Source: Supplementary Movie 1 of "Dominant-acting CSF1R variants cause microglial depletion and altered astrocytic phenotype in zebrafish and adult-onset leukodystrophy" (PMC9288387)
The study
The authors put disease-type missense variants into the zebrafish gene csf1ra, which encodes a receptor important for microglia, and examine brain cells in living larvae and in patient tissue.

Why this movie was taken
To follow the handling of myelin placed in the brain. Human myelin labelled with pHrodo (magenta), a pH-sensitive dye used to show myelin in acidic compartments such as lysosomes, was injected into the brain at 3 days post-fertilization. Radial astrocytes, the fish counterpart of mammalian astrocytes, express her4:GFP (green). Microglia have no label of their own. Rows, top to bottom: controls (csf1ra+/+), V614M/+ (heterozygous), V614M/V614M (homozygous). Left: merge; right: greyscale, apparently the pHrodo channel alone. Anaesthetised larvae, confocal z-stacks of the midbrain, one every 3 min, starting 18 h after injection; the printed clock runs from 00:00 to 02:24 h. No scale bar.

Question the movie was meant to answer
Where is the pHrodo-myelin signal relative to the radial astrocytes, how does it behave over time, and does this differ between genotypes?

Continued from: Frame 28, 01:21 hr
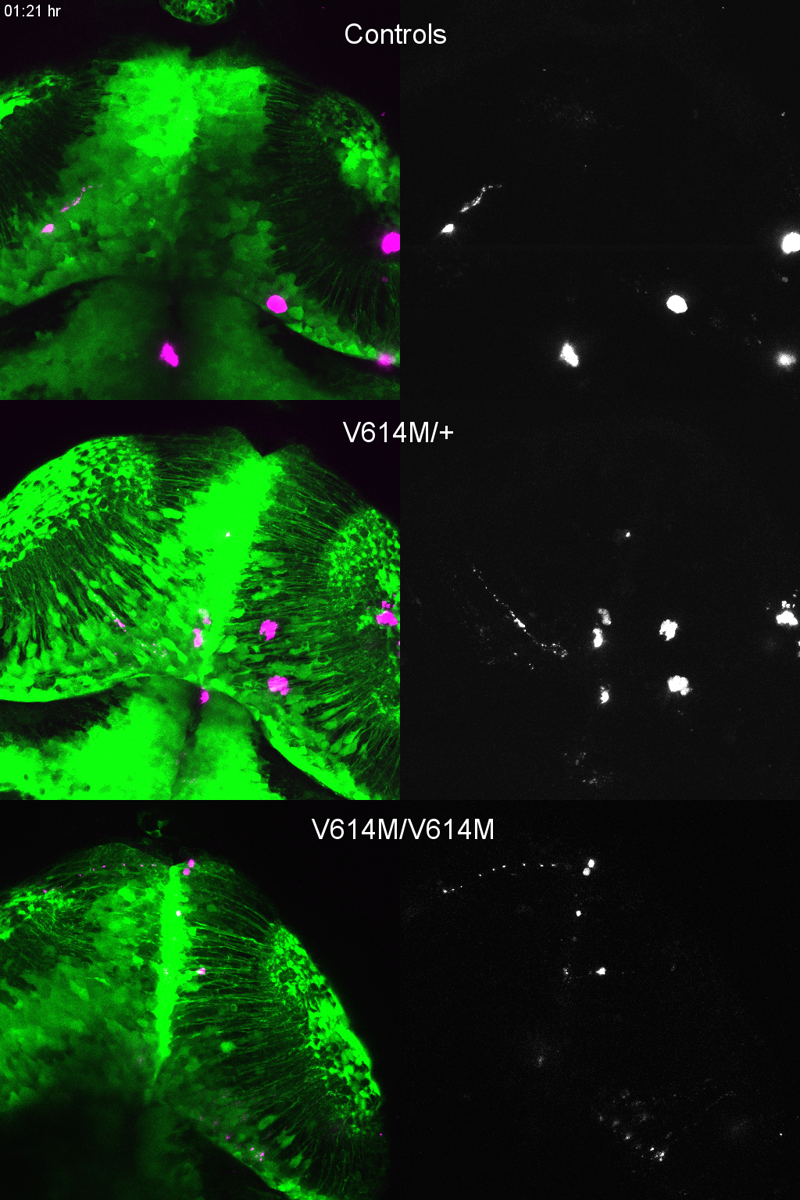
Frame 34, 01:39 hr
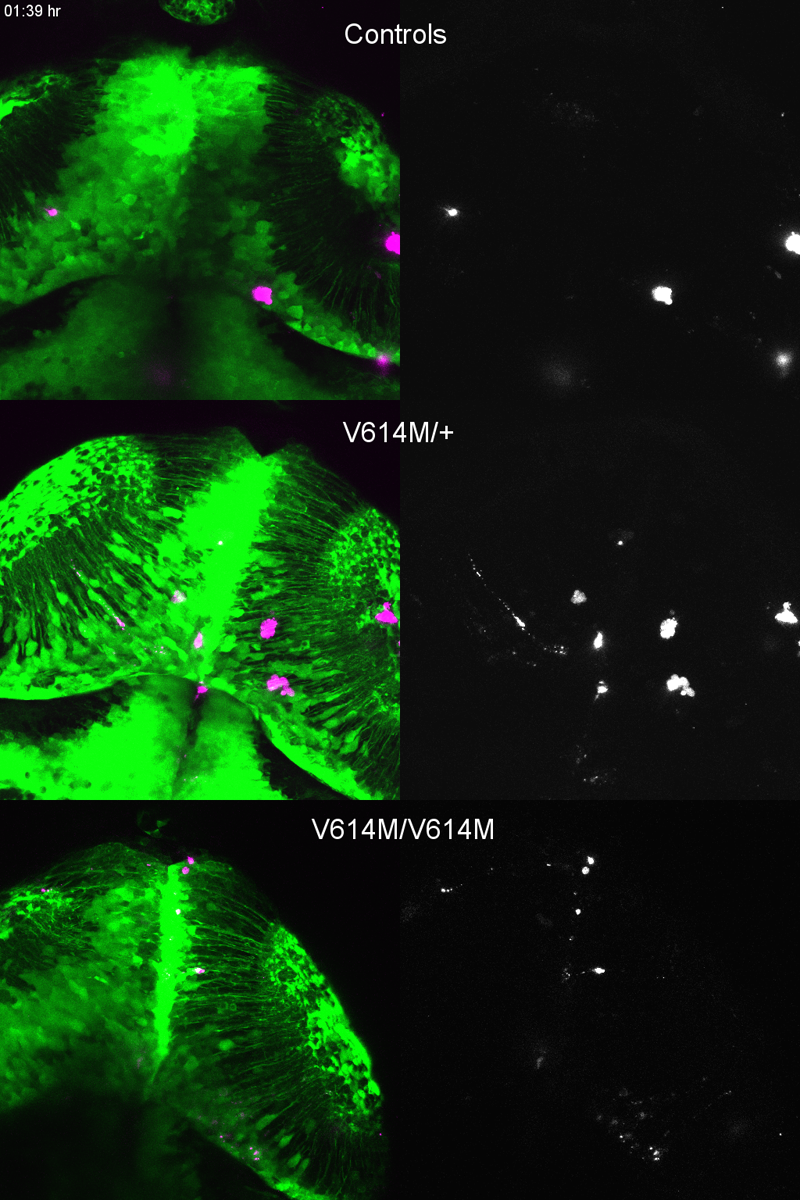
The control's wandering phagocyte gathers its scattered cargo back together. Its line of fragments, several load-widths long at 01:21, shortens from the tip while the main body moves forward by more than its own width to meet it; the two join by 01:33 and leave one compact load by 01:39. In other zebrafish work, phagosomes formed at the tips of microglial branches are carried back to the cell body (PMC9674339), so both inward transport and advance of the soma are plausible here. The midline load behind the tectum holds until about 01:30, then dims and has spread into a blur by 01:36 while other loads stay sharp. Its host has probably moved out of the imaged depth, since digestion or loss of acidity should dim it without blurring it. The load at the tectal margin starts to shift toward the midline after 01:30, trailing a small bud behind it.

In the heterozygote, the smaller load beside the midline separates from its neighbour, moving outward and forward mainly after 01:30, then rounds into a lobed cluster. The neighbour stays put, another independent burst.

In the homozygote, the frontal beads thin out again except near the ends of their path, while the spindle stays anchored. GFP at the spindle is now about 1.8 times that beside it, the clearest sign so far that it lies on or in an astrocyte, though stack overlap remains possible. No large roaming loads are seen there.

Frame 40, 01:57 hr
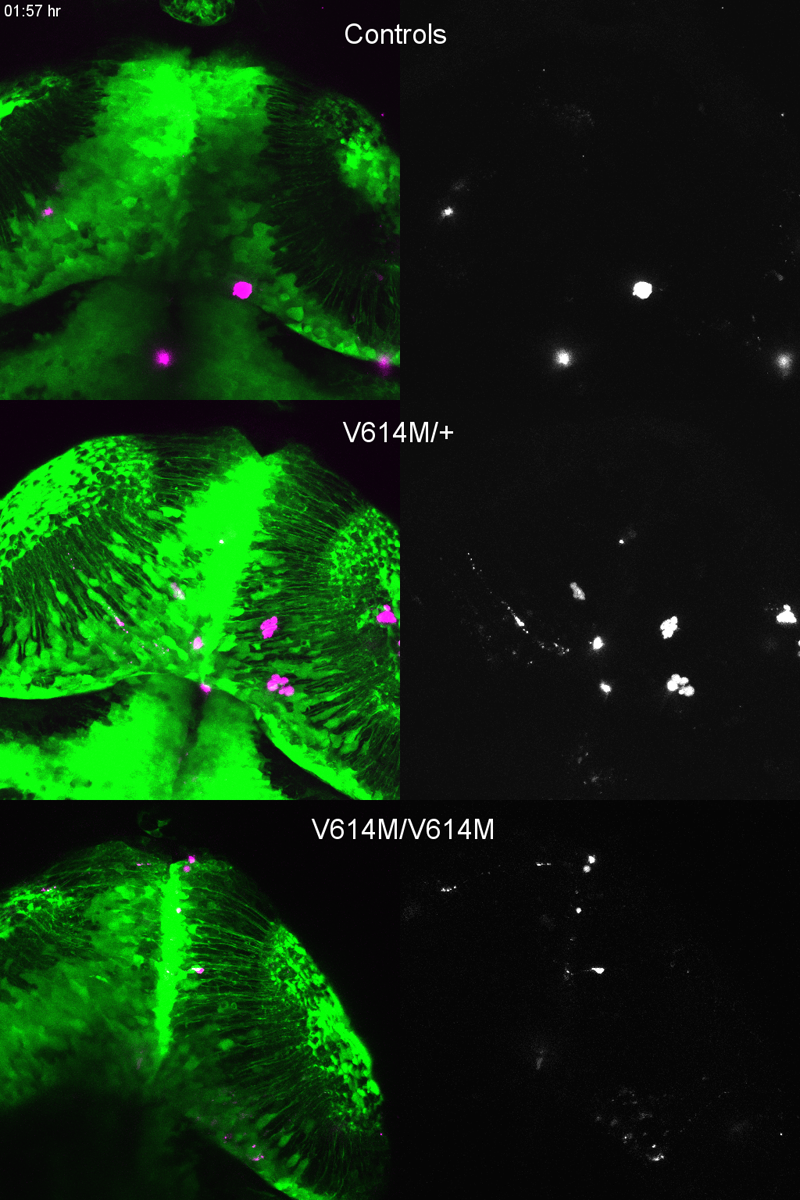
The control phagocyte at the tectal margin migrates toward the midline, and its load follows small fragments sent ahead. By 01:45 a small bud separates on the midline side; the main mass then stretches toward it, the two become indistinguishable by about 01:54, and the load rounds up in its new place at 01:57. Probably vesicles enter a leading process before the cell body catches up; unlike the wandering cell's withdrawn fragment line, this extension ends in displacement.

The midline load behind the tectum stays blurred until 01:54, then returns sharp and bright almost where it faded. That supports a move in depth and back, with its myelin still acidic rather than digested. Another load slips off the lateral field edge by 01:48, so its loss there is not clearance.

Heterozygous phagocytes mainly reshape in place, while the strung puncta hold their line. In the homozygote, the spindle stays anchored and only a few frontal beads reappear near the midline end of their path.

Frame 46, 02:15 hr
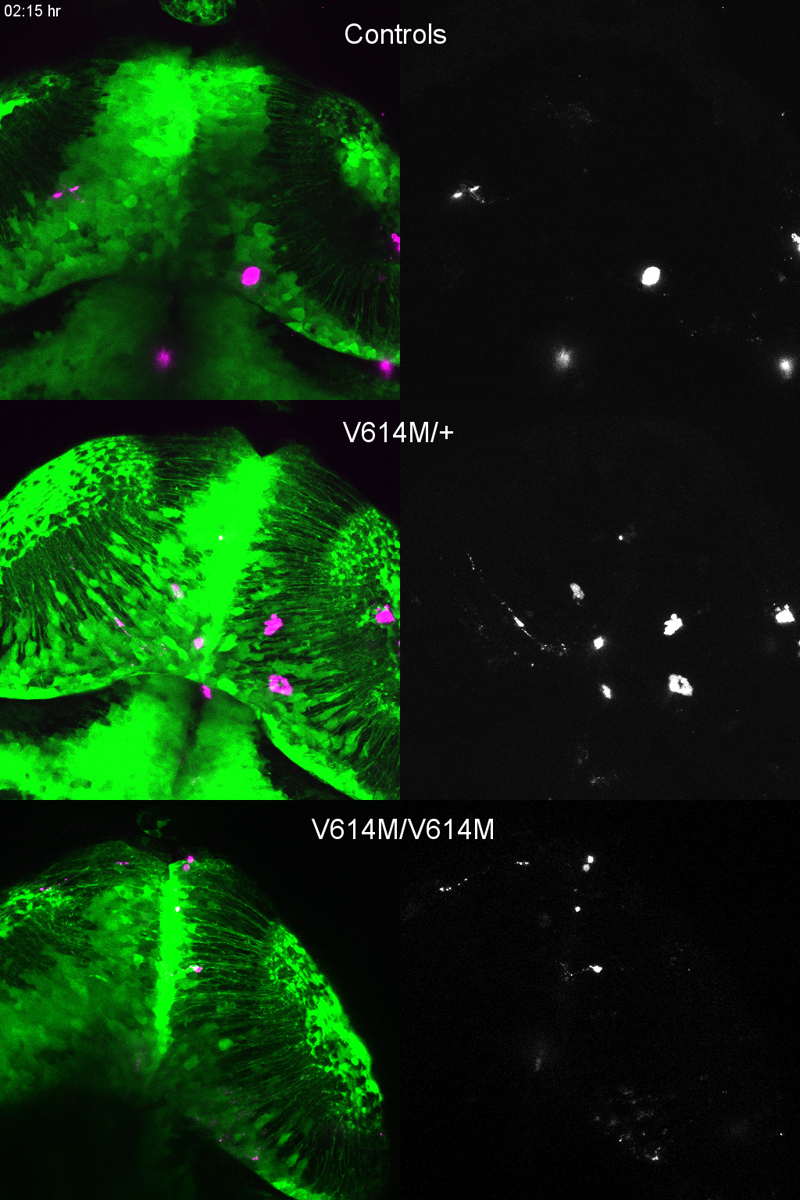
The control's phagocytes keep patrolling with their acidic loads, and two more cases show that disappearance is not clearance. The midline load behind the tectum stretches obliquely from 02:00 to 02:06, rounds up, then blurs and dims again by 02:15, a second probable excursion in depth. A load re-enters at the lateral field edge from about 02:09, perhaps the one that left earlier. Ahead of the wandering cell's compact load, a faint blurred deposit sharpens and brightens into thin branched strands by about 02:09, as if cargo were rising into the imaged depth; the compact load then moves forward and inward beside it by 02:15. These may be the process and soma of one cell or two cells meeting. The tectal-margin load drifts forward and outward after 02:06, partly reversing its earlier course.

In the heterozygote, a cluster's rounded lobes draw together around a dark centre, perhaps phagosomes packing around the nucleus or an unlabelled vacuole.

In the homozygote, the frontal beads fill in around 02:00 to 02:06, then thin out, while the spindle keeps its elongated form and anchored place, again separating confined cargo from roaming cells.

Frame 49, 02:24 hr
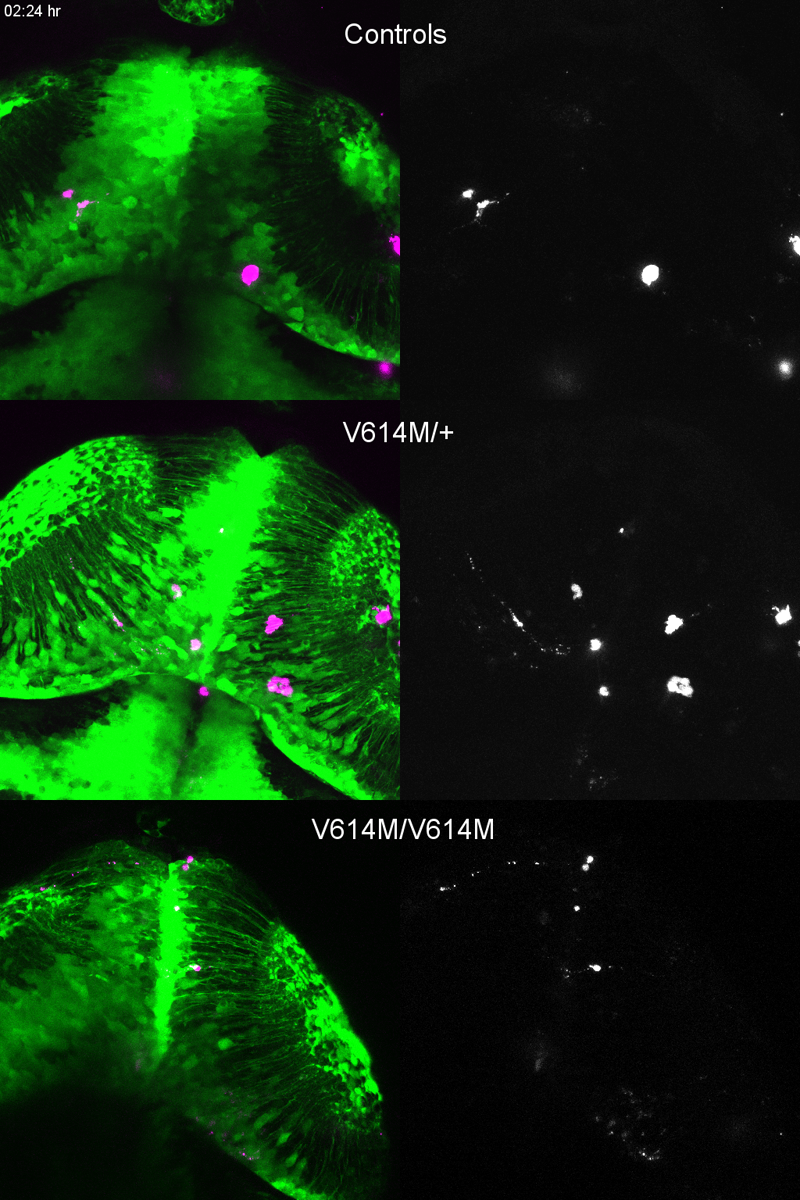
The control's branched load moves inward in a way that looks more like a microglial cell with an arbor than a simple rounded macrophage. It pulls together and shifts inward and backward by 02:21, with fine deposits already extending along two diverging branches that lengthen by 02:24; the compact load beside it follows inward by about its own width. Small acidic vesicles probably enter processes while larger phagolysosomes stay near the soma. The midline load fades into an ever broader blur, extending its probable excursion in depth. In the heterozygote, the midline body behind the tectum rounds up and the large clusters hold their places, but one of them sends a fine row of deposits forward and outward from 02:18, clearest at 02:21, a similar extension.

In the homozygote, fine dots again extend outward from the spindle along the radial processes, as they did in the first half hour, which strengthens the case for astrocyte-held myelin. Frontal beads reappear by 02:24, while the faint scatter near the back margin has thinned slowly, for reasons that slow tissue drift leaves open. Across the movie, control and heterozygous myelin is mostly in roaming phagocytes, while homozygous myelin is mostly path-confined. One larva per genotype and unlabelled microglia leave cell identity and genotype effects unproven.

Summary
Eighteen hours after injection, the midbrain holds myelin in acidic compartments within a stable scaffold of her4:GFP radial astrocytes. In the control and heterozygote, most signal is in large, cell-sized loads without matching GFP, probably phagolysosomes of microglia or related macrophages. These loads reshape within minutes and move in independent bursts. A small heterozygous load follows its own arm toward the midline by 00:09; a large one crosses the radial processes by 01:03 and settles by about 01:12; a control load moves toward the midline by 01:57. The control's wandering load extends fragments ahead (01:03–01:21), gathers them again (01:39), and ends beside a branched load with fine extensions (02:24). The control's midline load blurs (by 01:36), returns sharp (01:57) and blurs again, so its disappearance probably reflects movement in depth rather than digestion. In the homozygote, small deposits predominate: a spindle stays anchored along radial processes beside the midline, frontal beads come and go along one path, and faint puncta are scattered near the back of the tectum. Complete digestion of a load is not seen within 2.4 hours. The control image at 00:06 repeats the one at 01:00 and was not used.

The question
The movie answers partly. Control loads mostly lie apart from GFP-labelled structures and move past astrocytes that stay still (00:00, 01:03, 02:24); GFP inside the large control and heterozygous loads is typically about four-fifths of that around them. The heterozygote resembles the control, but also has puncta persistently strung on one line. In the homozygote, large roaming loads are absent. Its spindle remains beside and parallel to radial processes, GFP there rises from no brighter than the tissue beside it to about 1.8 times brighter by 01:39, and dots extend along the processes early and again at 02:18–02:24. This fits myelin held by astrocytes when microglia are scarce or impaired. In other work, larvae lacking both csf1r genes have almost no microglia, and their radial glia contain large acidic structures resembling phagolysosomes (PMC6772114). Stack overlap still cannot prove that the myelin is inside them here. One larva per genotype, unlabelled microglia and possible dose differences leave the genotype effect suggestive. Uptake itself occurred before filming.

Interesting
First, small deposits often run ahead of a load in both control and heterozygote; the load then follows (00:03–00:09, 00:12–00:24, 01:45–01:57) or the deposits are gathered back as it advances (01:21–01:39). Small vesicles may enter probing processes while bulky phagolysosomes stay near the soma. I am moderately confident; a membrane-labelled microglial reporter, imaged faster, would test it.

Second, heterozygous loads often look like clusters of separate lobes, one around a dark centre from about 02:03, whereas control loads are often smoother. Altered phagosome fusion or maturation is possible, but confidence is low because saturation, cell shape and meal size could also explain it. Lysosomal membrane markers and lobe counts across many larvae would help.

Third, homozygous beads repeatedly thin out and reappear along one frontal path, suggesting vesicle traffic in a thin process. I am fairly confident of the confinement, but not of the cell type or transport. Sparse astrocyte labelling, fast single-plane imaging and myelin carrying a second, pH-insensitive dye would separate transport, focal change and altered acidity.

